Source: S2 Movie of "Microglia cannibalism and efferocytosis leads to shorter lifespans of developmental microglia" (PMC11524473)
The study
The authors use living transgenic zebrafish larvae to follow individual microglia, the resident phagocytes of the brain, during the days when these cells are colonising the brain. They combine time-lapse imaging, photoconversion labelling and drug treatments to ask what becomes of single microglia over time.

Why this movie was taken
It is the second of two example movies from the intact, uninjured brain, with no drug treatment mentioned. The larva is Tg(pu1:GFP), in which pu1 regulatory sequences drive GFP throughout the cytoplasm of microglia; pu1 can also label other macrophages. The paper calls GFP-negative inclusions inside microglia "vacuoles". There is one panel in one channel, shown in grey (brighter means more GFP). Larvae were anaesthetised, mounted dorsally in agarose and imaged by spinning disk confocal microscopy. Recording began at 4 days post fertilization and the full time lapse lasted 24 h, one image every 5 min; the clock in this clip runs from 00:00 to 08:25, read as hours:minutes. Scale bar 10 µm. The paper does not identify the grey textured areas at the lower edge.

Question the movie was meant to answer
What do individual microglia in the intact brain do over several hours, and does their shape, position or GFP signal change?

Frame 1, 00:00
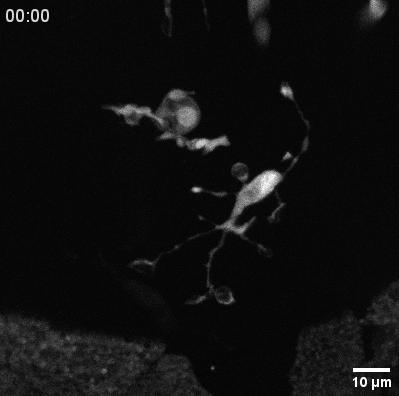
Microglia, the brain's resident phagocytes, are settling into the larval brain at this age. In zebrafish they derive from macrophages that enter from outside, drawn partly by dying neurons. They then survey the tissue with thin actin-based filopodia and thicker branches that contain both actin and microtubules [PMC9674339], engulf corpses and debris, and digest them in acidifying phagosomes. Because pu1-driven GFP fills the cytoplasm, it reports cell shape and leaves engulfed cargo as dark vacuoles. The recording asks what individual cells do in uninjured tissue, and whether their form, position or GFP persists.

Two cells dominate, in different states. The lower microglia looks healthy and actively surveying: its bright, elongated soma, about 13 µm long, sends out thin branches reaching tens of micrometres. Several end in bulbs, and two carry GFP-lined rings around dim centres, one beside the soma and a roughly 5 µm one at a distal tip, probably phagocytic cups or young phagosomes around cargo.

The upper cell has a dimmer, rounded body about 11 µm across, with dark patches, a bright sphere inside and short, thick, lumpy arms. It may be loaded with engulfed material, or it may be a stressed cell rounding up; the bright sphere could be its nucleus or GFP-positive cargo. One frame cannot decide.

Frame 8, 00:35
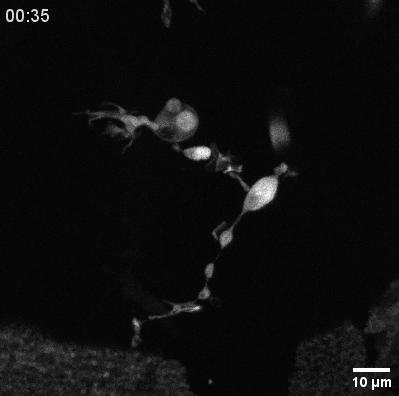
The lower microglia keeps surveying from a nearly fixed soma, rebuilding its branches within minutes, and finally reaches toward its neighbour. Its long far-side branch persists, with a changing tip, until 00:30 and is largely withdrawn by 00:35. Meanwhile a short, bulb-tipped branch appears facing the upper cell and opens into a ruffled, branched ending beside that cell's bright lobe. The speed fits actin-driven extension; a "find-me" signal could be guiding it, but chance contact is possible and no engulfment is visible.

The upper cell is remodelling unevenly. Its arm nearest the neighbour contracts between 00:10 and 00:20 into a compact, brighter lobe, probably because cytoplasm is packed into less volume, while the opposite arm sprouts fine branches. That motility argues against a cell already dead, though stress remains possible; the inner sphere persists.

The ring beside the lower soma vanished by 00:10 and other tip rings came and went, so they were more likely transient probing cups than settled phagosomes.

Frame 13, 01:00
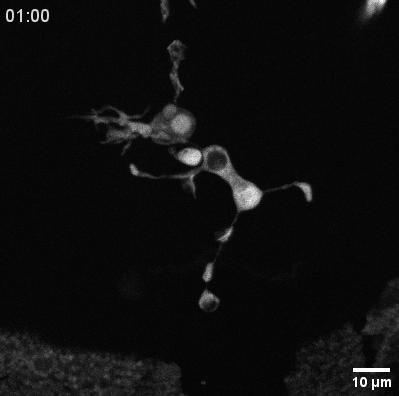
The lower microglia is feeding: its probing branch has become a phagocytic arm that encloses an unlabelled object beside the upper cell. By 00:40 the branch has thickened and formed an open cup; ruffles fold over it at 00:45-00:50, and by 01:00 a smooth GFP rim surrounds a dark vacuole about 5-6 µm wide. Actin probably drove cup growth and closure. The size suits an apoptotic neuron, though large-scale fluid uptake is possible. The bright lobe remains outside, so the earlier idea that the upper cell was the target looks weaker.

Cytoplasm shifts toward the meal, as the arm swells while the soma shrinks and moves a few micrometres. Surveillance continues: the long lower branch withdraws its outer segment and ends in a new cup-like ring, while fresh branches extend beneath the upper cell and on the opposite side.

The upper cell keeps its rounded body, inner sphere and motile arms. A process of uncertain origin appears above it by 00:50.

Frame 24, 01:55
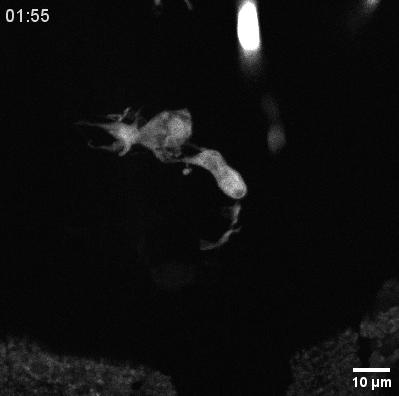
The lower microglia is processing what it took up while it draws its cell body toward its neighbour. Its vacuole, 5-6 µm wide at 01:00, shrinks to about 2 µm by 01:20, leaving only faint dark patches by 01:55. Phagosomes elsewhere shrink by losing fluid and fragmenting, but a loss this fast could also mean a fluid-filled macropinosome, or a vacuole leaving focus, so the apoptotic-neuron reading is weaker. The arm and soma even out into one elongated body, so the bulk of the cell now lies several micrometres closer to the upper cell.

This cell withdraws its far-side branch by 01:05 and shows only a brief new one at 01:15. Its lower branch is almost gone at 01:25, then regrows from 01:30 as a curved process, so surveillance dips and resumes.

At the interface, the bright lobe becomes ruffled and multi-lobed against the upper cell, then loses its distinct form by 01:45. At 01:10 it looks continuous with the lower cell's arm, so my assigning it to the upper cell is now uncertain. Fine processes still bridge the cells, without visible engulfment. The upper cell gathers its far arms into a broader, brighter lobe and becomes angular, so it remains motile; its inner sphere persists.

An intensely GFP-positive cell of uncertain identity enters at the far edge at 01:55.

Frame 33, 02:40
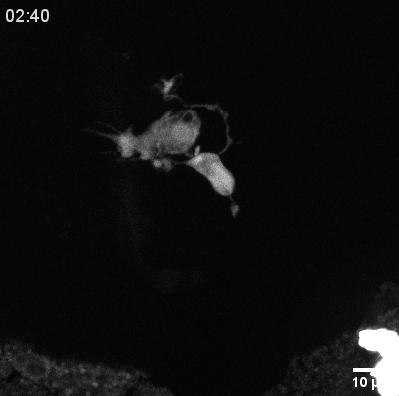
The lower microglia redirects its surveillance from the tissue below it to the surroundings of its neighbour. Its lower branch fans out at 02:00, condenses into a bulb by 02:10 and is mostly withdrawn by 02:40. Meanwhile two branches appear on the upper-cell side by 02:20. The bulb-tipped inner one shrinks to a stub by 02:40, while the outer one grows into a thin arc over the neighbour, with a ruffled ending beyond it. About 25 µm in half an hour is well within the extension speeds of zebrafish microglial branches [PMC9674339], and recycling of the old branch may help feed it. The arc loops around unlabelled space rather than wrapping the cell, so engulfment is not shown. The process above the upper cell at 00:50 could have had the same origin.

The lower soma compacts to a smooth body without visible vacuoles, consistent with completed processing or cargo leaving focus.

The upper cell starts to lose its outreach. It rounds again and pulls in its far branches, which cover about half as much area by 02:40 as at 02:15, leaving a compact lobe with a few fine processes. Its inner sphere stays distinct until about 02:30, then blends into the brighter body. A dark vacuole about 3 µm wide appears at its edge, possibly new cargo or fluid. This could be ordinary reshaping or an early sign of stress.

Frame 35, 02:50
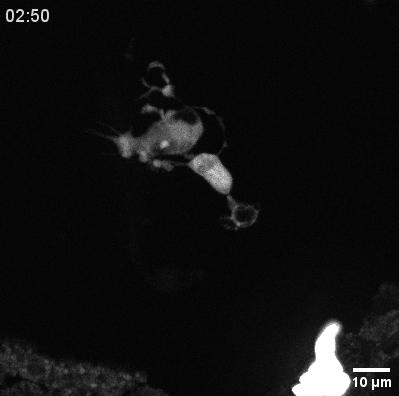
The lower microglia is probing on two fronts, so its turn away from the tissue below was only temporary. Its withdrawn lower stub regrows into a hooked branch by 02:45, and by 02:50 the branch ends in a thin GFP-lined ring about 7 µm wide. The arc's far ending also opens into an incomplete ring. This speed suggests actin-driven cups, perhaps around cell-sized targets, but earlier rings were often transient and neither shows completed uptake.

The upper cell's edge vacuole widens from about 3 to 6 µm, passing through a folded, crescent-like form at 02:45. It may be taking up cargo or fluid, or a vacuole may be swelling. Short processes sprout beside it, while a compact bright spot appears inside, possibly GFP-rich cargo or packed cytoplasm.

An intensely GFP-positive cell, already at the edge at 02:40, crawls roughly 15 µm along the lower textured tissue, changing shape in an amoeboid way. It is probably a mobile macrophage; its relation to the microglia is unknown.

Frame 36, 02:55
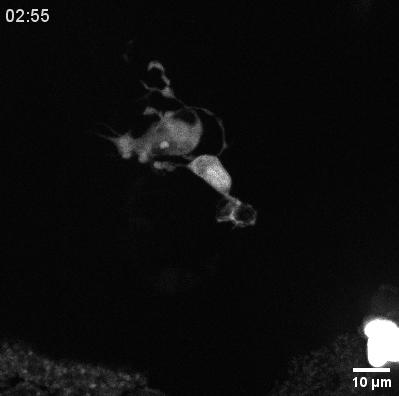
The lower microglia holds on to its distal target and works the surroundings. The 7 µm ring on its lower branch persists, and GFP-lined membrane now borders a second dim pocket beside it, so the two share a wall. The soma tapers into a sturdier stalk, suggesting that cytoplasm flows toward the site. This fits actin-driven cups forming around neighboring targets, though folded sheets could look similar, and no cargo is drawn in. By contrast, the arc's far ring opens slightly wider, so that probe is probably reopening without uptake.

The upper cell's 6 µm vacuole persists within a thin outer GFP rim, which favors an internal compartment over a passing membrane fold. Its compact bright spot also persists.

The intensely GFP-positive cell, if it is the same one, reverses: it is about 18 µm back toward the edge it came from after five minutes, and rounds from a tapered form. Such amoeboid speed and back-and-forth movement, while both microglial somata stay put, support a mobile macrophage or another pu1-positive myeloid cell patrolling locally rather than heading for the microglia.

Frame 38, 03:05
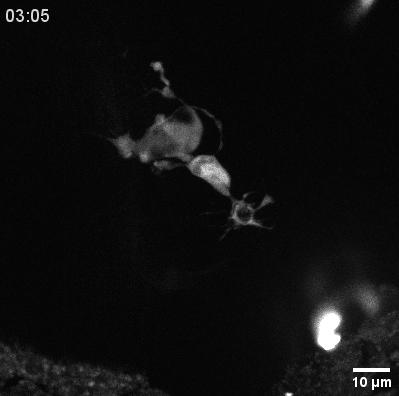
The lower microglia commits to one distal target while exploring around it. Its ring stays in place with a rim about 6 µm wide, but by 03:05 the rim is smoother and bears several radiating processes, one with a flared tip, reaching roughly 5-8 µm. This fits a closing phagocytic cup that doubles as a new branching point, probably actin-driven. Closure is unproven, and the ring has not moved toward the soma. The second pocket is gone by 03:00, so it was more likely a transient fold or probe than a second engulfment. The arc's far ring collapses into a beaded, bulb-tipped strand, supporting abandonment without visible uptake.

The upper cell keeps its 6 µm vacuole and draws a nearby process into a stub. Its compact bright spot fades by 03:00 and is gone by 03:05, through dispersal or leaving focus.

The intensely GFP-positive cell stays near the edge until 03:00, then moves about 15 µm and bends into a bilobed form, suggesting stop-and-go amoeboid migration.

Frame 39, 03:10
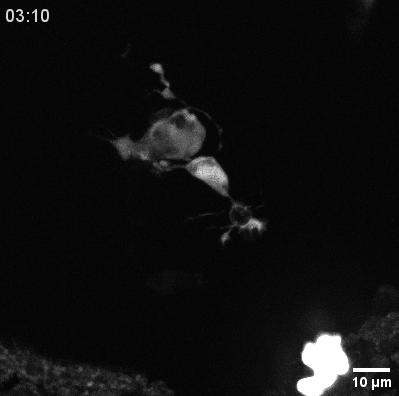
The lower microglia still holds its distal target, but rebuilds the membrane around it within five minutes. The roughly 6 µm ring stays in place with a thinner, more even rim, while the flared process is gone and a bright, ruffled cap spreads on the ring's far side beside a new bulb-tipped process. Cytoplasm has probably shifted from the rim into an actin-driven lamella, as a cup might do when it seals, or the cell may be reaching for something beyond. Closure remains unproven, since the ring has not moved toward the soma.

The upper cell is losing its polarity. Its far lobe keeps only a few short wisps, its vacuole narrows from about 6 to 4 µm with a bright patch at the rim, and a faint, GFP-poor dome about 5 µm wide bulges from its upper surface. The dome could be a membrane bleb on a stressed cell, or a thin sheet from either cell. Fluid loss, folding or rotation could explain the vacuole; digestion is not shown.

The intensely GFP-positive cell spreads from a bilobed form into a multi-lobed body at least 17 µm long that reaches the edge of view. This fits amoeboid protrusion, although more of the cell entering focus, or a second cell joining it, could look the same.

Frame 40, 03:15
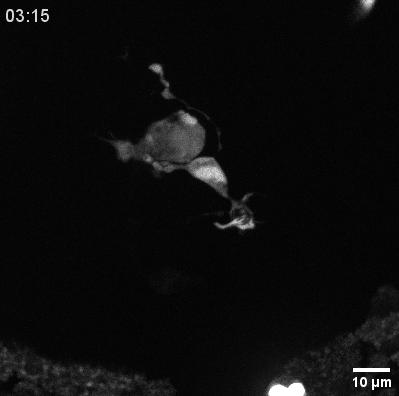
The lower microglia keeps hold of its distal target and now folds membrane across it. The ring stays in place at about 6 µm, but bright strands from the far-side cap cross its outer half, leaving a dim pocket about 3 µm wide. The bulb-tipped process gives way to a smooth, curved one about 5 µm long, and a short branch appears on the soma side. Actin-driven ruffles may be closing the cup, although a fold lying over an open ring would look similar. Closure and inward transport remain unproven.

The upper cell rounds into a smoother body and all but loses its edge vacuole within five minutes, keeping a dim trace about 2 µm wide. A bright patch about 5 µm long now occupies that edge, and the faint dome is gone. The vacuole probably collapsed, emptied or left focus, which weakens the idea of stable cargo; the patch may be cytoplasm filling the space.

The intensely GFP-positive cell moves about 12 µm and largely leaves view, supporting rapid amoeboid migration. Another GFP-positive structure brightens at the opposite edge, perhaps a second cell arriving or coming into focus.

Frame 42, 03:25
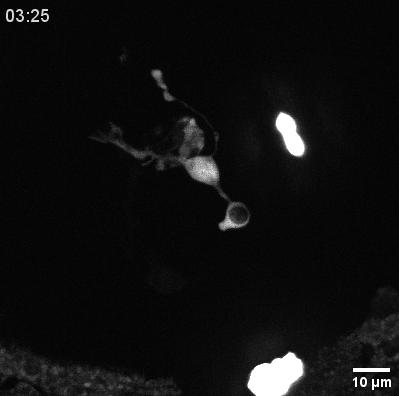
The upper cell appears to collapse, probably by membrane rupture and death. Before that it withdraws and swells or thins: by 03:20 its far branches, retracting since about 02:15, are almost gone, the body is round and about 15 µm across around its inner sphere, and its GFP has dimmed by about a quarter since 02:40 while the neighbour's has not. Five minutes later about nine tenths of the body's remaining GFP is gone, leaving a dim ghost and, against the neighbour, a ragged patch about 10 µm long. Sudden leakage of soluble GFP would explain this, and branch loss with dilution beforehand suits a swelling, lytic death and revives the stressed-cell reading. The body slipping out of focus is possible, although its neighbour stays sharp and equally bright.

The lower microglia probably completes its distal engulfment: its processes retract to a knob as a smooth, even rim rounds up around a 6 µm vacuole, still not carried inward. At 03:20 it also pushes a strand against the upper cell. By 03:25 a branched process about 25 µm long looks continuous with its soma, so some arms I assigned to the upper cell may be its own.

Two intensely GFP-positive bodies are in view at 03:25, one about 20 µm away. Damage signals might attract them, but a faint signal preceded the visible collapse.

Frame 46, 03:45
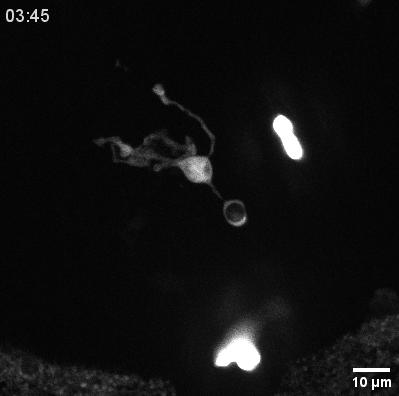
The lower microglia now appears to wrap the space its neighbour occupied, as if handling a corpse. By 03:30 its membrane forms a thin GFP-lined loop about 15 µm wide, matching the lost cell's former size and joined to both the soma and its branched arm. The loop is clearest at 03:35, then folds and flattens into ragged strands by 03:45. This could be an actin-driven cup closing over GFP-depleted remains or failing, but the cell's collapsing shell could look similar. The upper body does not return, which favours death over a brief loss of focus; the "remnant" at 03:25 may have been partly this microglia's membrane.

The distal vacuole loses its knob by 03:30 and stays about 6 µm wide, with cytoplasm gathered on its far side. It is retained on a thinner stalk, neither shrinking nor carried inward.

One intensely GFP-positive cell stays put; the other changes shape and depth. Neither approaches, which weakens the damage-attraction idea.

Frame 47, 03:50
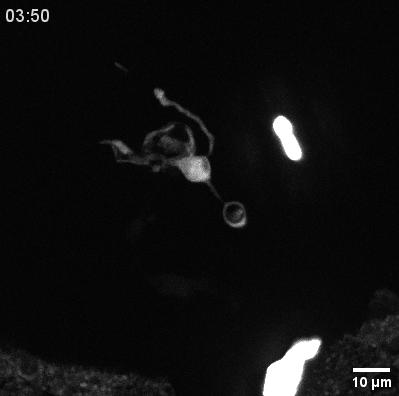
The lower microglia reopens its wrap into a cup, so the ragged strands at 03:45 look less like a failed attempt or a collapsing shell. Two curved arms, joined to its soma and branched process, now rise around a space about 14 µm wide and nearly meet at the far side, leaving a narrow gap. A dim GFP-positive patch about 6 µm long lies inside. It may be the neighbour's GFP-depleted remains, which would make this corpse engulfment, but a sheet forming the cup's floor could look the same. Actin-driven ruffling could rebuild the arms within five minutes; closure is not shown.

The distal vacuole keeps its 6-7 µm size and stalk, while faint GFP texture appears inside, probably rim cytoplasm above or below it or weakly labelled cargo. Digestion is not evident.

The intensely GFP-positive cell at the textured tissue elongates and extends a blunt lobe sideways, an amoeboid change not aimed at the wrap; the other stays put.

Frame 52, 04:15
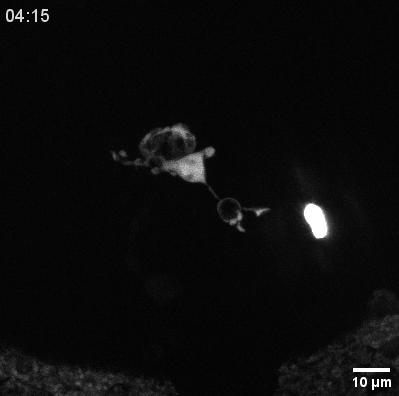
The lower microglia gathers membrane back to the disputed site, opening its wrap and then rebuilding it. The far-side arm breaks up by 04:05, but an arch re-forms by 04:10, and by 04:15 a nearly continuous GFP rim about 15 by 10 µm, crossed by inner strands, sits against the soma. This fits repeated actin-driven attempts to enclose a large object, although stacked ruffles could look similar. The dim patch I suggested might be a corpse became a soma-side stub by 04:00, so it was more likely the microglia's own membrane.

The long arc steadily retracts into a bulb while the soma broadens, probably recovering cytoplasm for the wrap.

The distal vacuole stays about 6-7 µm wide and clears of texture, which favours overlying cytoplasm. Its far side sprouts processes from 03:55, making it a surveillance outpost without visible digestion.

One intensely GFP-positive cell leaves view by 04:00; the other, if the same cell, waits until 04:10, then jumps about 24 µm, again suggesting stop-and-go migration.

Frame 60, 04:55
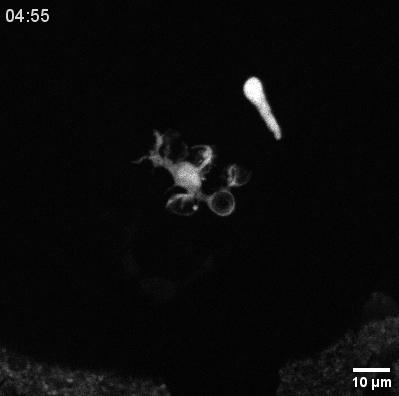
The lower microglia changes from a reaching to a gathered, many-cupped state, drawing its distal vacuole inward for the first time. A process beyond the vacuole grows to roughly 15 µm by 04:30, then retracts by 04:40, while the stalk thickens and shortens. The vacuole ends about 4 µm nearer the rounded soma; contraction or cytoplasmic flow could pull it. Ruffles sweep over it at 04:50, yet it re-emerges smooth-rimmed and about 7 µm wide, supporting a sealed compartment without visible digestion.

The large wrap breaks into smaller folds by 04:30. By 04:55 several cup-like sheets, about 5-8 µm wide, surround the soma, probably from actin-driven ruffling. With similar cups forming all round, my corpse-wrapping interpretation weakens: this may be general sampling or fluid uptake. One pocket beside the soma at 04:40 is gone by 04:50.

An intensely GFP-positive cell disappears by 04:30; at 04:55 one about 18 µm long appears near the microglia, its rounded end and tapered tail suggesting migration. Its identity and direction are uncertain.

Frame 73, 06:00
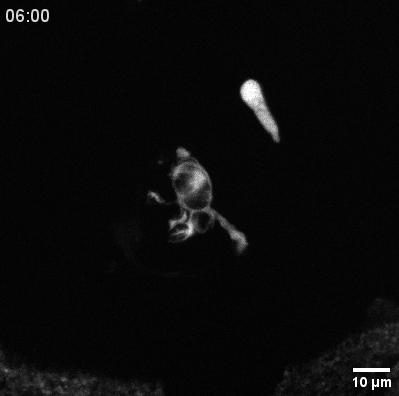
The lower microglia carries its distal vacuole into the cell body and becomes heavily vacuolated. At 05:00 a second ring of similar size overlaps it beside the soma, probably one of the cups seen at 04:55, while on the side its neighbour once occupied the cell raises a thick-walled cup around an unlabelled space about 8 µm wide, which folds away by 05:05. By 05:05 the stalk has shortened until the roughly 7 µm distal vacuole abuts the soma, and by 05:15 both rings lie within the soma's end, which finally supports sealed uptake and inward transport of the distal one. In other zebrafish work, phagosomes formed at branch tips are likewise carried to the cell body [PMC9674339].

Another compartment appears at the opposite end by 05:40. By 06:00 two large vacuoles distend the body to about 14 by 10 µm, leaving a thin GFP rim and a brighter band that may contain the nucleus. A further pocket, about 6 µm wide, adjoins the body. Phagosome fusion, swelling or new uptake could explain this; the cargo and any digestion remain unseen.

Surveillance continues: a branch about 25 µm long forms by 05:15 and largely retracts by 05:40, while new cups and another process appear by 06:00.

The intensely GFP-positive cell keeps its position and shape for an hour, so its tapered form was not evidence of active migration.

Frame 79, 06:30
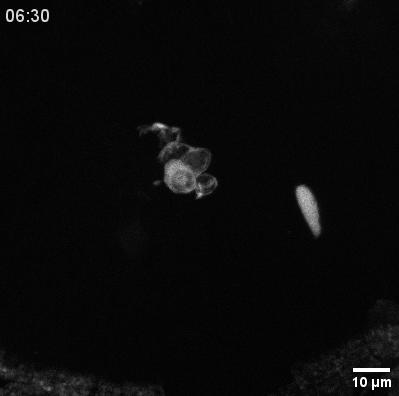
The microglia trades its distended, two-vacuole body for a compact one ringed by thin-walled compartments. Its third pocket is gone by 06:05 and the lower branches are withdrawn by 06:10, so that pocket was probably an open fold. The large vacuoles fold and lose clarity, and by 06:20 the soma is denser and brighter while a sheet arches over it. Fluid loss or fragmentation, with cytoplasm packing into the freed space, could explain this, as could vacuoles shifting out of the soma; digestion is not shown. By 06:30 a body about 9 µm wide holds a GFP-textured, ring-bounded sphere, perhaps nucleus or cargo, and compartments of about 5-8 µm adjoin it. This resembles the upper cell before its collapse, but processes still form and retract within minutes, so the cell is active.

The intensely GFP-positive cell extends its narrow end by 06:25, then, if it is the same cell, jumps about 30 µm that way by 06:30. The end I called a tail therefore leads, and its long pause was part of stop-and-go migration, possibly along a tissue track.

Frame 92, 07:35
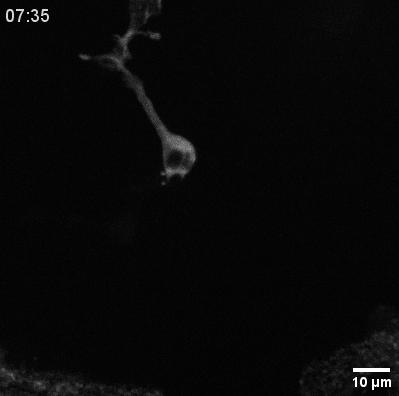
The microglia changes from a folded, many-compartment body into a polarised cell with one dominant arm, probably by redirecting its cytoplasm. It draws in its scattered probes by 06:50, when a broad pocket adjoins the soma. By 07:00 it has a compact body and a thin process over 30 µm long, which reaches the edge of view by 07:15. Its base then thickens at 07:25, and by 07:35 a stalk about 3 µm wide carries several branches. This order suggests extension of a thin process followed by cytoplasmic flow outward. It could serve long-range surveillance, but the soma has already shifted about 8 µm toward the arm's base, so preparation for migration is at least as likely. Some of the process may have come into focus.

The soma shrinks to about 8 µm wide, its compartments reduced to one clear dark vacuole about 4 µm across, perhaps through fusion, emptying or loss of focus. Its resemblance at 06:30 to the cell that collapsed therefore did not predict imminent death.

The intensely GFP-positive cell moves farther away by 06:40 and is gone by 06:50, by migration or leaving focus.

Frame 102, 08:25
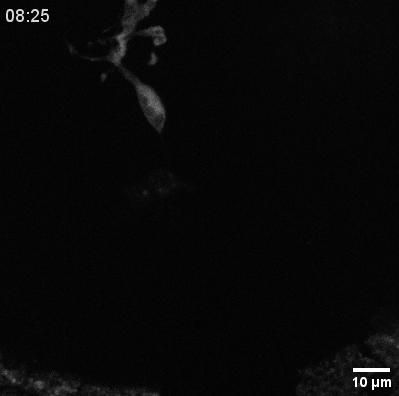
The microglia now moves its cell body along the arm it built, so that arm served as a migration path as well as for surveillance. The branched hub stays in place while cytoplasm packs into the stalk base by 07:45. By 08:10 the soma is a smooth spindle with a pointed rear. Its centre advances about 13 µm by 08:25 as the stalk shortens, which suggests actomyosin pulling toward an anchored hub. At roughly 0.3 µm per minute this is slow beside the patrolling microglia of the zebrafish spinal cord, which average 1.5 µm per minute [PMC4553390].

The rear becomes lacy and vacuolated by 07:50 and largely separates by 08:00, leaving dim, speckled material behind a thin trailing thread. The microglia has probably shed GFP-poor membrane, perhaps with vacuole contents. A faint, out-of-focus cell lying a cell length or two away then stretches toward this material at 08:05 and has left its old position by 08:10, when a patch about 12 µm wide surrounds the specks. That patch is therefore probably part debris and part third cell, possibly another microglia coming to clear it; uptake is not resolved. A small dim compartment remains at the spindle's rear, so the vacuole was not wholly lost.

The leading branches still form ring-ended probes. The cell's slow fade matches a fade across the whole field, so its cytoplasm appears intact and the cell active.

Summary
Microglia colonising the larval brain combine surveillance, uptake and movement by continually reallocating cytoplasm among branches, cups and soma. The lower microglia rebuilt its branches within minutes, then drew its soma toward its neighbour, so that the cell centres closed from about 28 to 12 µm by 03:20. It formed a 5-6 µm vacuole beside that neighbour by 01:00, which shrank by 01:55. From 02:50 it held a second, distal target of 6-7 µm, drawing it into the soma by 05:15. The rounded upper cell gained and largely lost an edge vacuole (02:40-03:15), pulled in its far branches from 02:15 and dimmed by about a quarter, then lost about nine tenths of its body's remaining GFP between 03:20 and 03:25, probably by rupture and death. The lower microglia's membrane enclosed that site (03:30-04:15), perhaps to engulf the remains, then formed cups all round (04:55). It became heavily vacuolated by 06:00, compacted, built one dominant arm (07:00-07:35), and moved its soma along it by 08:25, apparently shedding GFP-poor material from its rear. Intensely GFP-positive cells, probably macrophages, moved in stop-and-go bursts, sometimes reversing.

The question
The movie answers partly. Individual microglia followed different courses. One remodelled, engulfed targets, carried a vacuole inward (04:55-05:15), drifted toward its neighbour over the first hours and later moved its soma about 13 µm along a new arm (07:35-08:25), keeping its GFP apart from a field-wide fade. The other stayed rounded, lost its branches, then its body disappeared and did not return (03:20-03:25), so shape, position and GFP can all change in uninjured brain. Shape change and soma movement are clear. Death is probable, because no death marker is present and part of the cell could have left focus. Consumption of one microglia by the other is only suggested by the 03:30-04:15 wrap; no labelled corpse is seen entering. Two cells cannot show how common either fate is.

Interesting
1. The upper cell withdrew its branches and its GFP thinned for about an hour, then vanished within five minutes while its neighbour stayed bright. This order suits a swelling, lytic death better than apoptotic shrinkage, perhaps after heavy phagocytosis. I am fairly sure of death, but unsure of the mechanism or cause. Faster full-depth imaging with a membrane-impermeant dye, a nuclear marker and inhibitors of apoptosis and of necroptosis would test it.

2. The neighbour's membrane surrounded the vacated space within about five minutes and became vacuole-rich later. Microglia may clear, and so cannibalise, dying microglia. My confidence is low to moderate, as similar cups later formed all round the cell. Photoconverting one microglia beforehand and seeking its signal inside the other, with a phosphatidylserine reporter, would test it.

3. The distal vacuole stayed on its branch for about two hours before reaching the soma. Uptake at branch tips followed by transport to the cell body is known in zebrafish microglia [PMC9674339]; the long hold is what stands out here, and it may delay digestion. I am fairly sure of the delay, less so of when the cup sealed. Membrane, pH and lysosome reporters could time sealing and acidification; disrupting microtubules or myosin in microglia could test transport.

